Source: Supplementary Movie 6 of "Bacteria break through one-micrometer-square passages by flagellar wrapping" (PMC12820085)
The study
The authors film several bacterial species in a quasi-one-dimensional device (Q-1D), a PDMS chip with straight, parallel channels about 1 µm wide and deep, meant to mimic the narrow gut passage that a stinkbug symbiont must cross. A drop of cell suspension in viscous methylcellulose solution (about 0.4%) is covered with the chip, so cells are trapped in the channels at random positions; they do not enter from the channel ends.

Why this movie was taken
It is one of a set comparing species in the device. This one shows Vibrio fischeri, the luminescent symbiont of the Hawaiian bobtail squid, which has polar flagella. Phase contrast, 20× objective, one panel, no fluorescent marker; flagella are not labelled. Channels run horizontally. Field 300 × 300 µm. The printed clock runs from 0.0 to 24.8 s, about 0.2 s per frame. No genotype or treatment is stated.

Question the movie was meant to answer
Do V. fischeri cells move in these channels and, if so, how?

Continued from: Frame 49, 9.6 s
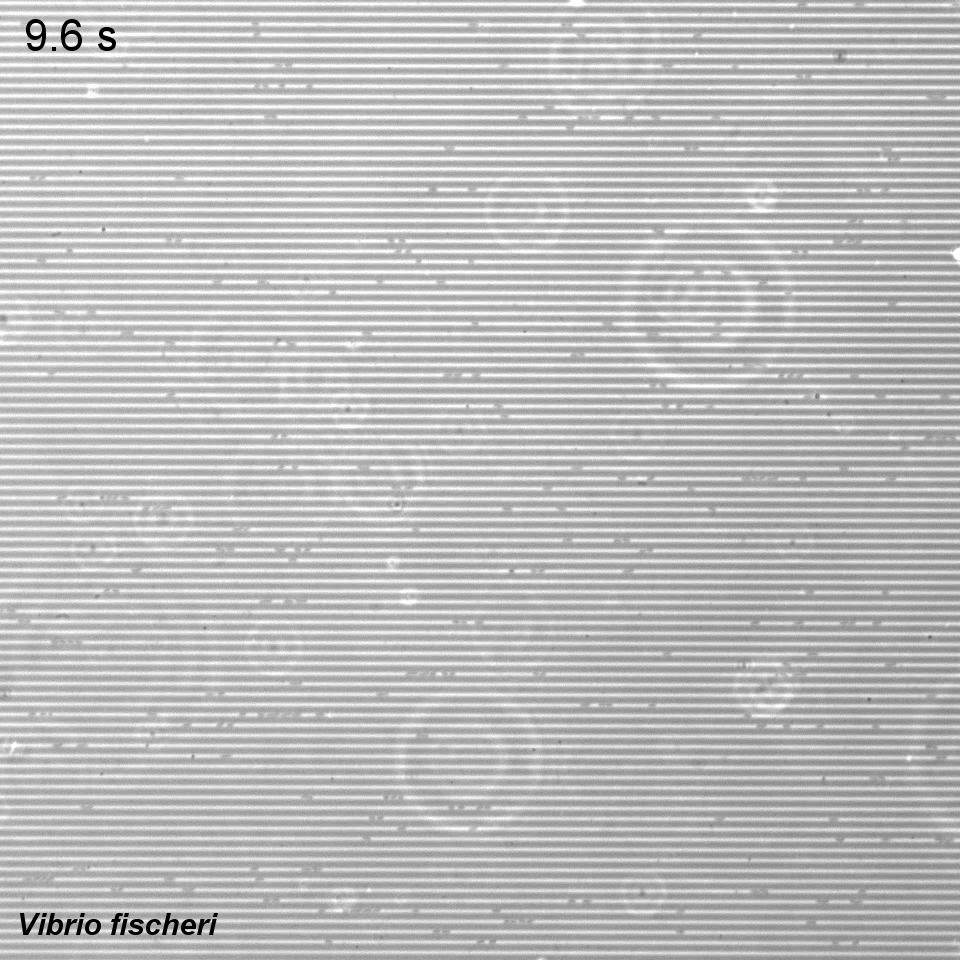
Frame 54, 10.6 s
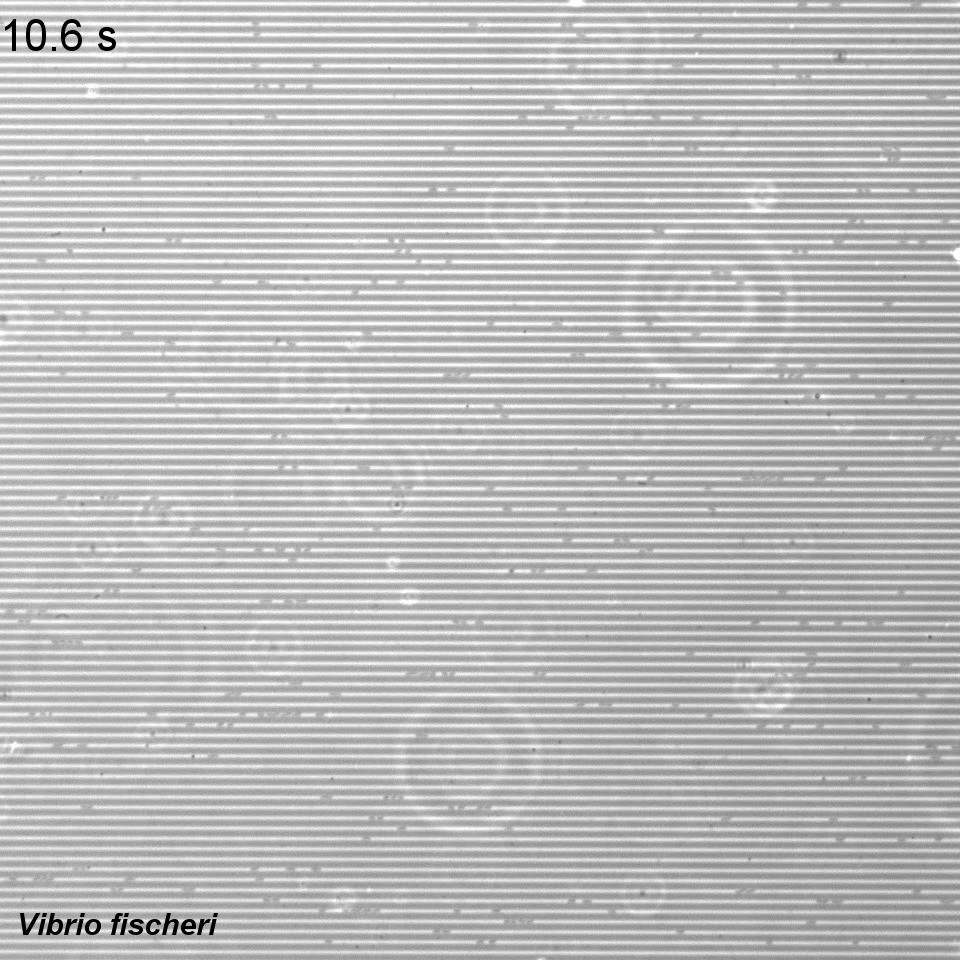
V. fischeri reverses out of a dead end. In the upper right, the two swimmers that ran into the stationary cell by 9.6 s both leave it, along the side they came from, and are about 12 and 20 µm away by 10.6 s. They need no free space ahead and no room to turn round; switching the motors is enough.

Beyond the right-side file, the roaming cell turns once more and swims about 20 µm back toward the file in one second. The outer cell of the former pair also comes in and the file closes up, so all three mobile cells of this channel are near the fixed end again. In the channel just above, a swimmer ends a run of about 30 µm at 10.2 s and turns with no neighbour close by.

Contact is thus one place where cells turn but not the only one. Blocked cells could be reversing at their usual rate, without sensing the obstacle. The longest file remains fixed.

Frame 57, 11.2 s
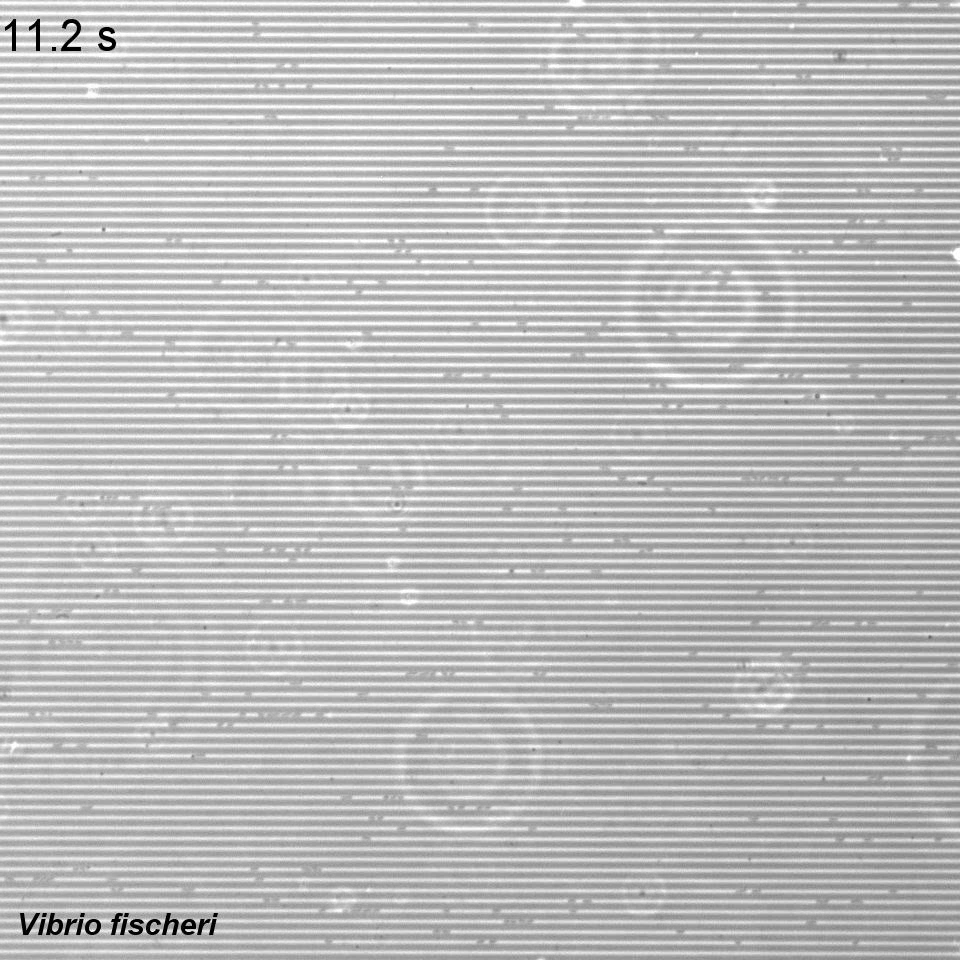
V. fischeri cells keep turning in open channel. The roaming cell beside the right-side file reverses near 10.8 s while still some 8 µm short of its neighbours, and swims out again by about 6 µm. It turned before contact, so neither collision nor recoil caused it.

Below the packed file, two well-separated cells share a channel. The left one reverses at 10.6 s, having run toward the left, and the right one swims about 13 µm toward it at near 20 µm/s before slowing at the end of its run. They approach each other, so each must power its own motion. The slowing comes with no cell visibly blocking it, as expected if runs end when the motors pause or switch.

Many other swimmers, in more than 20 channels, reverse within this 0.6 s. The blocked end of the right-side file and the longest file hold their positions.

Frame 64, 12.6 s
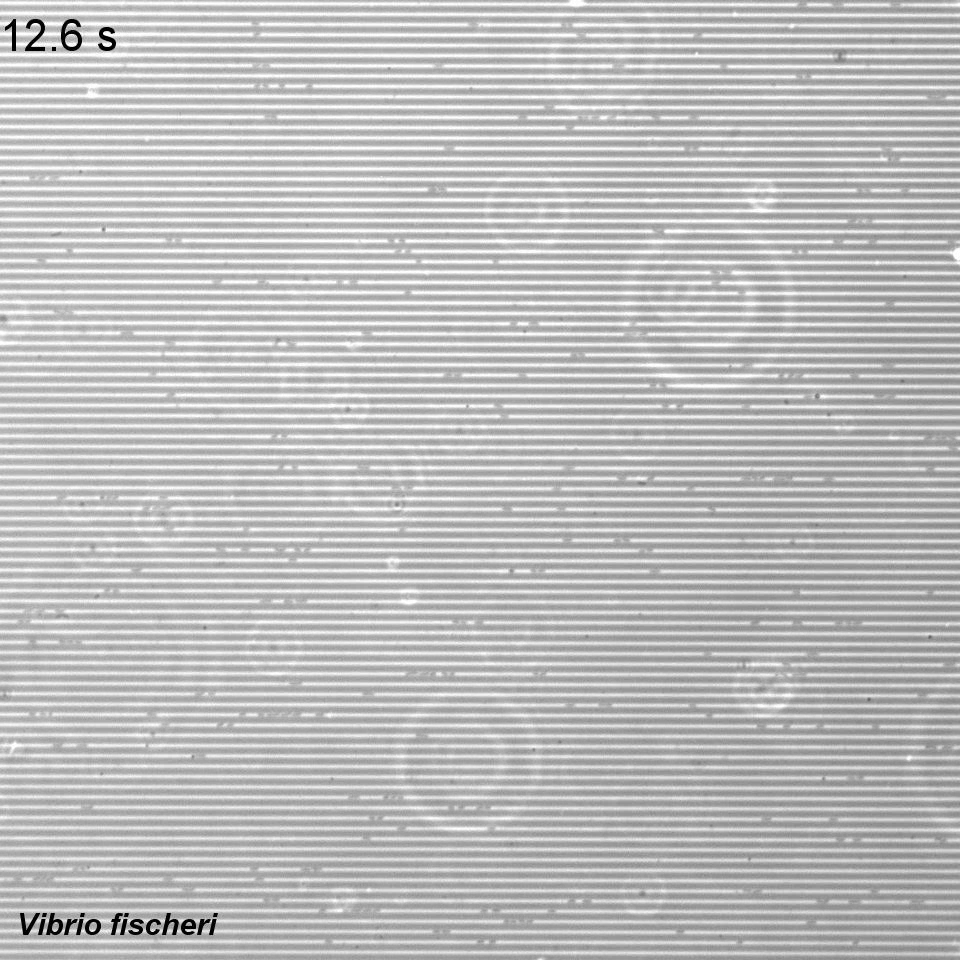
V. fischeri runs mostly end in reversals, and one trajectory shows the slowdown directly. Right of centre, a cell swims about 14 µm in 0.8 s (near 17 µm/s), slows, turns at 12.2 s with no cell ahead of it, and by 12.6 s is about 7 µm back along its path. The moment of near standstill is the turning point, passed in a few tenths of a second. The roaming cell beside the right-side file likewise turns twice, out to about 20 µm beyond the file at 11.6 s, back in by 12.4 s and then out.

True pauses also occur. Left of centre, a cell that swam about 20 µm away from a stationary neighbour sits still for about 1.5 s in open channel. Its motors may have stopped, or the wall may be locally tight or sticky.

Near the left edge, a cell that had rested against an immobile file for more than 10 s swims slowly out by several micrometres. Long immobility is therefore not always permanent, although the longest file has not moved.

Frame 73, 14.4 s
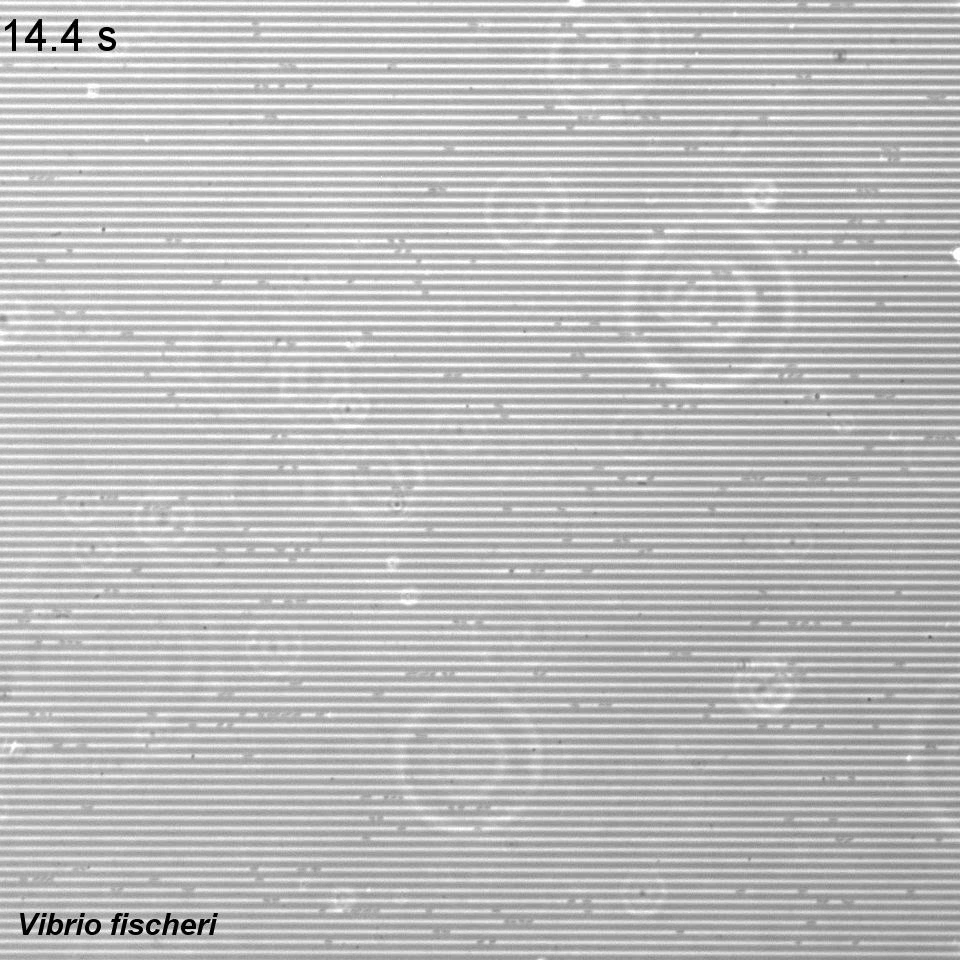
The two mobile V. fischeri cells at the free end of the right-side file swim out together, farther than passive relaxation could carry them: a small gap at 13.2 s has grown to about 13 µm by 14.4 s. The fixed end stays where it was. Their motors probably switched outward at nearly the same time, or the outer one cleared the way for the inner one. They have moved separately earlier, so there is no fixed link between them.

The roaming cell in this channel rules out a shared flow: it runs about 17 µm outward, turns near 13.7 s, and by 14.4 s has come some 10 µm back toward the pair while the pair is still heading out.

Above mid-field, two swimmers that had met and stayed in contact for over a second part. One leaves at about 20 µm/s while the other stays close to the meeting point, so a head-on block also ends when one cell changes its thrust. The longest file remains immobile.

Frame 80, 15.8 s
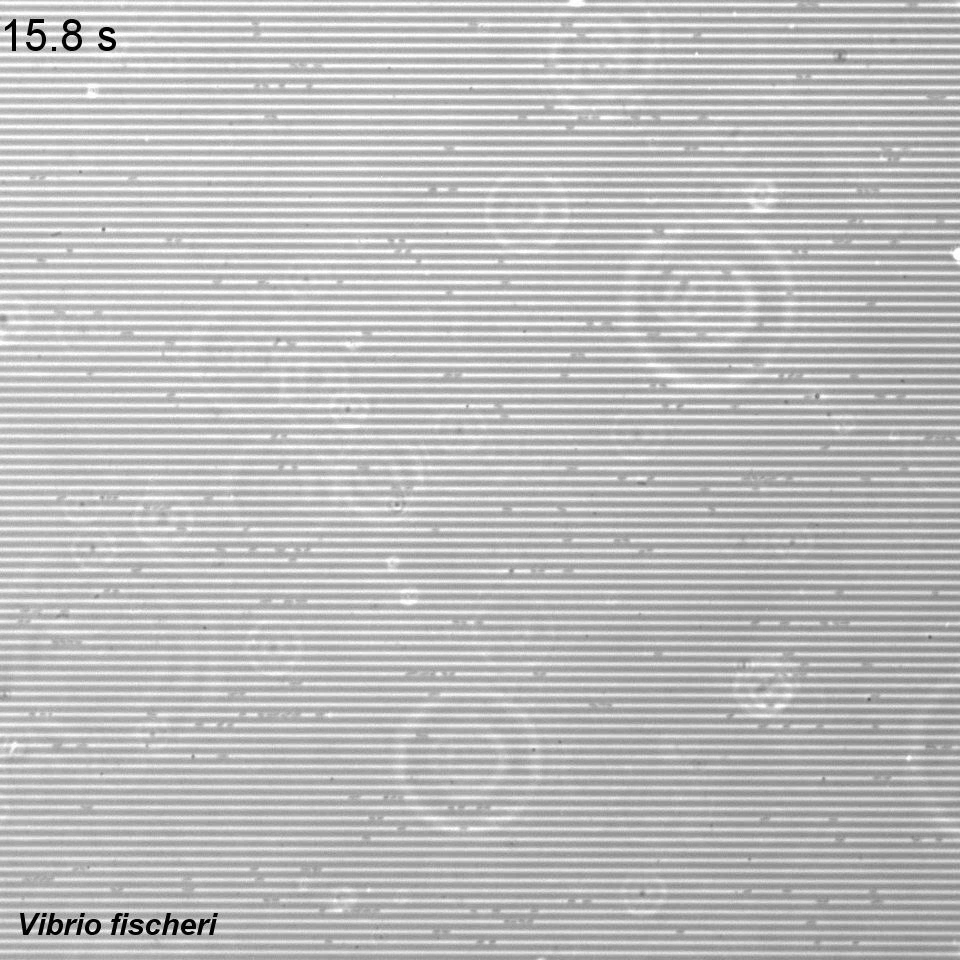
The pair of V. fischeri cells that left the right-side file swims back to it, completing an out-and-back trip of more than 10 µm. They turn at about 14.4 s, move inward at roughly 6–8 µm/s and have nearly closed the gap to the fixed end by 15.8 s. With so little room to turn, a change in flagellar rotation explains this better than crowding recoil does.

The roaming cell comes within about 2 µm of the returning pair, turns at about 15.0 s and swims some 8 µm out while the pair is still going in. Opposite movement in one channel again excludes flow.

Above mid-field, the cell that left a head-on meeting covers about 20 µm, stops for a few tenths of a second and continues the same way, so not every stop ends in a reversal. Near the left edge, the cell that began moving late returns to the immobile file it had left. The longest file remains fixed.

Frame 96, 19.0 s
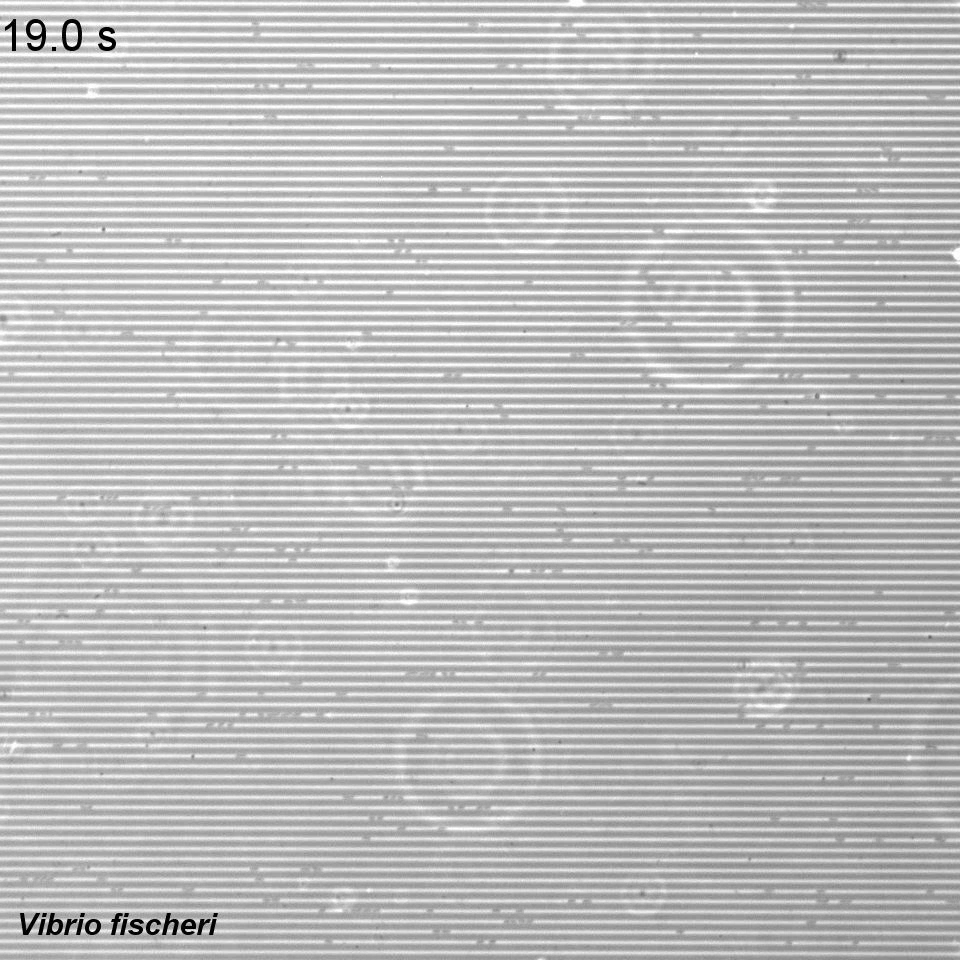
The mobile V. fischeri cells of the right-side channel make another cycle. The pair is pressed against the fixed end at 16.0–16.4 s, swims out to about 8 µm by 18.0–18.4 s and then begins to come back. Beyond it the roaming cell runs about 20 µm out, turns at 17.4 s, comes back about 9 µm, turns again near 18.1 s and leaves toward the edge of the field. Cells keep their order, so these are the same individuals, each switching on its own schedule.

In the channel just below, two cells swim about 40 µm in the same direction, one behind the other, then reverse separately and swim back, the hindmost covering another 40 µm or so. Such repeated reversal returns a cell over its own path, so a long distance swum gives little net travel.

Lower down, a cell stops in open channel by about 16.4 s and is still there at 19.0 s, with no neighbour touching it. It was swimming and reversing until then, so it has paused or become stuck rather than lost its flagella beforehand. The longest file remains immobile.

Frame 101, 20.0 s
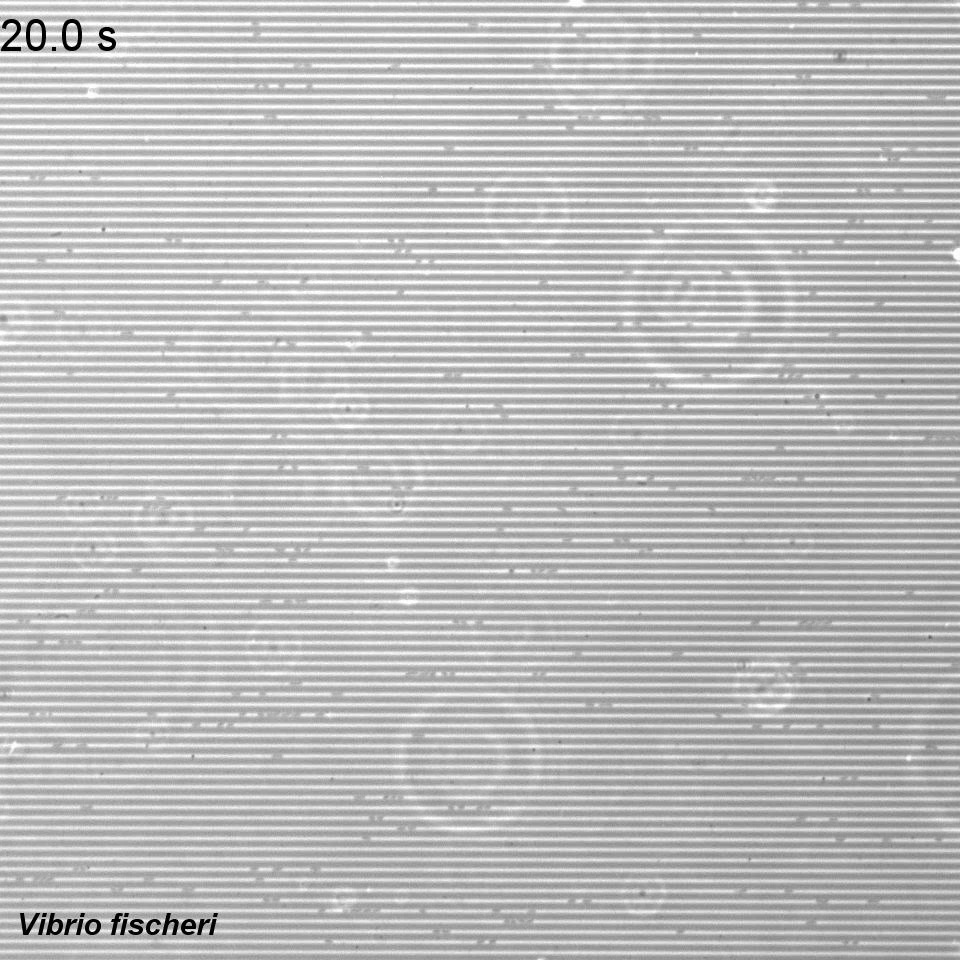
The two mobile V. fischeri cells at the free end of the right-side file part again: the inner one swims back into contact by 19.6 s while the outer one stays a few micrometres out. This repeats their earlier separation and confirms that neighbours in one channel set their thrust independently. The roaming cell leaves the field at about 19.2 s and is back at its edge by 20.0 s, so it has reversed out of sight.

Lower on the right side, two groups in one channel move toward each other by roughly 6–8 µm each and meet as a compact file by 20.0 s. Shared flow cannot drive this, so files also form when swimmers collide head-on and neither side can get past.

The cell that stopped in open channel lower down is still halted, and the longest file remains fixed.

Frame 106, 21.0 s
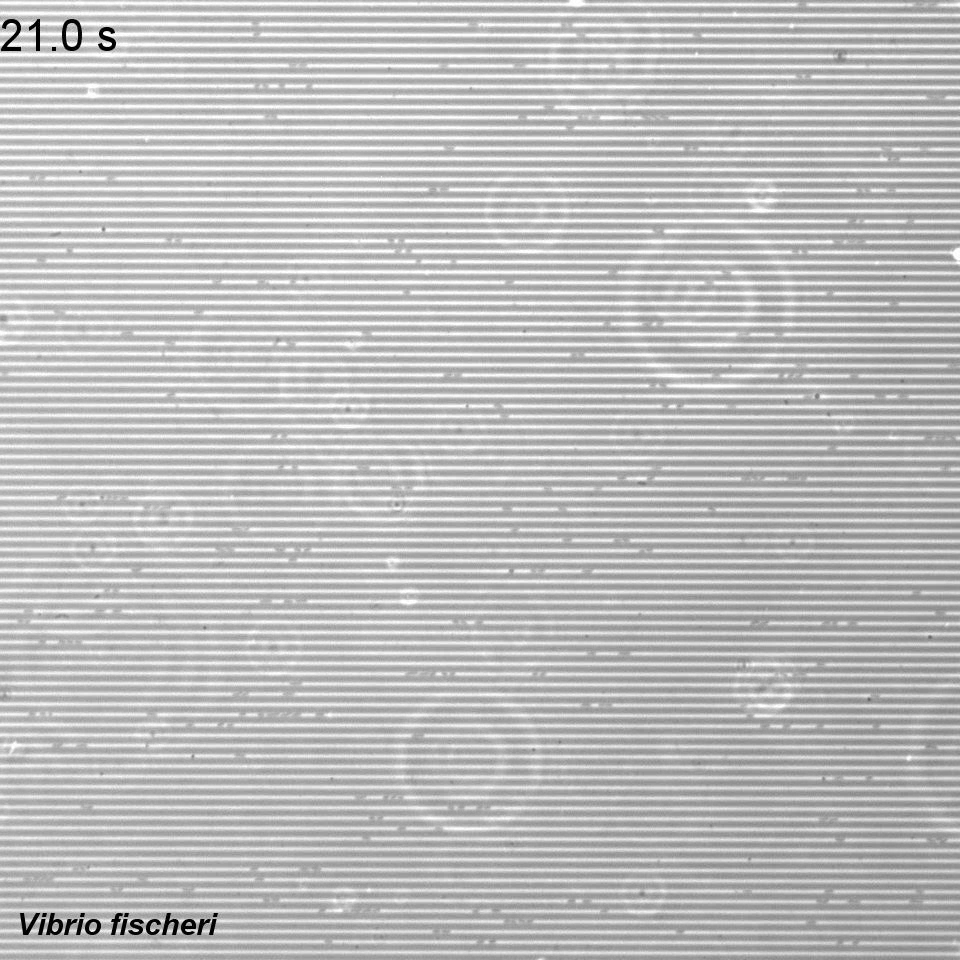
The V. fischeri cells that met head-on do not stay jammed. The compact file formed lower on the right side by 20.0 s separates in both directions: by 21.0 s one cell has moved roughly 11 µm back to a stationary neighbour, and another sits about 8 µm out on the opposite side. No swimmer here is seen getting past a stationary cell, so both sides most likely reversed after meeting, although similar swimmers passing one another cannot be ruled out inside a blurred group. Either way, shared flow cannot drive cells apart.

Beside the right-side file, the inner mobile cell leaves the fixed end again, so both members of the pair are out by about 5 µm at 20.8 s, and the roaming cell has moved out of view once more.

Above mid-field, a lone cell ends a run of about 12 µm by about 21 s without touching a neighbour. Contact and open-channel turns thus go on side by side. The longest file remains immobile, so meeting and parting involve only the active swimmers.

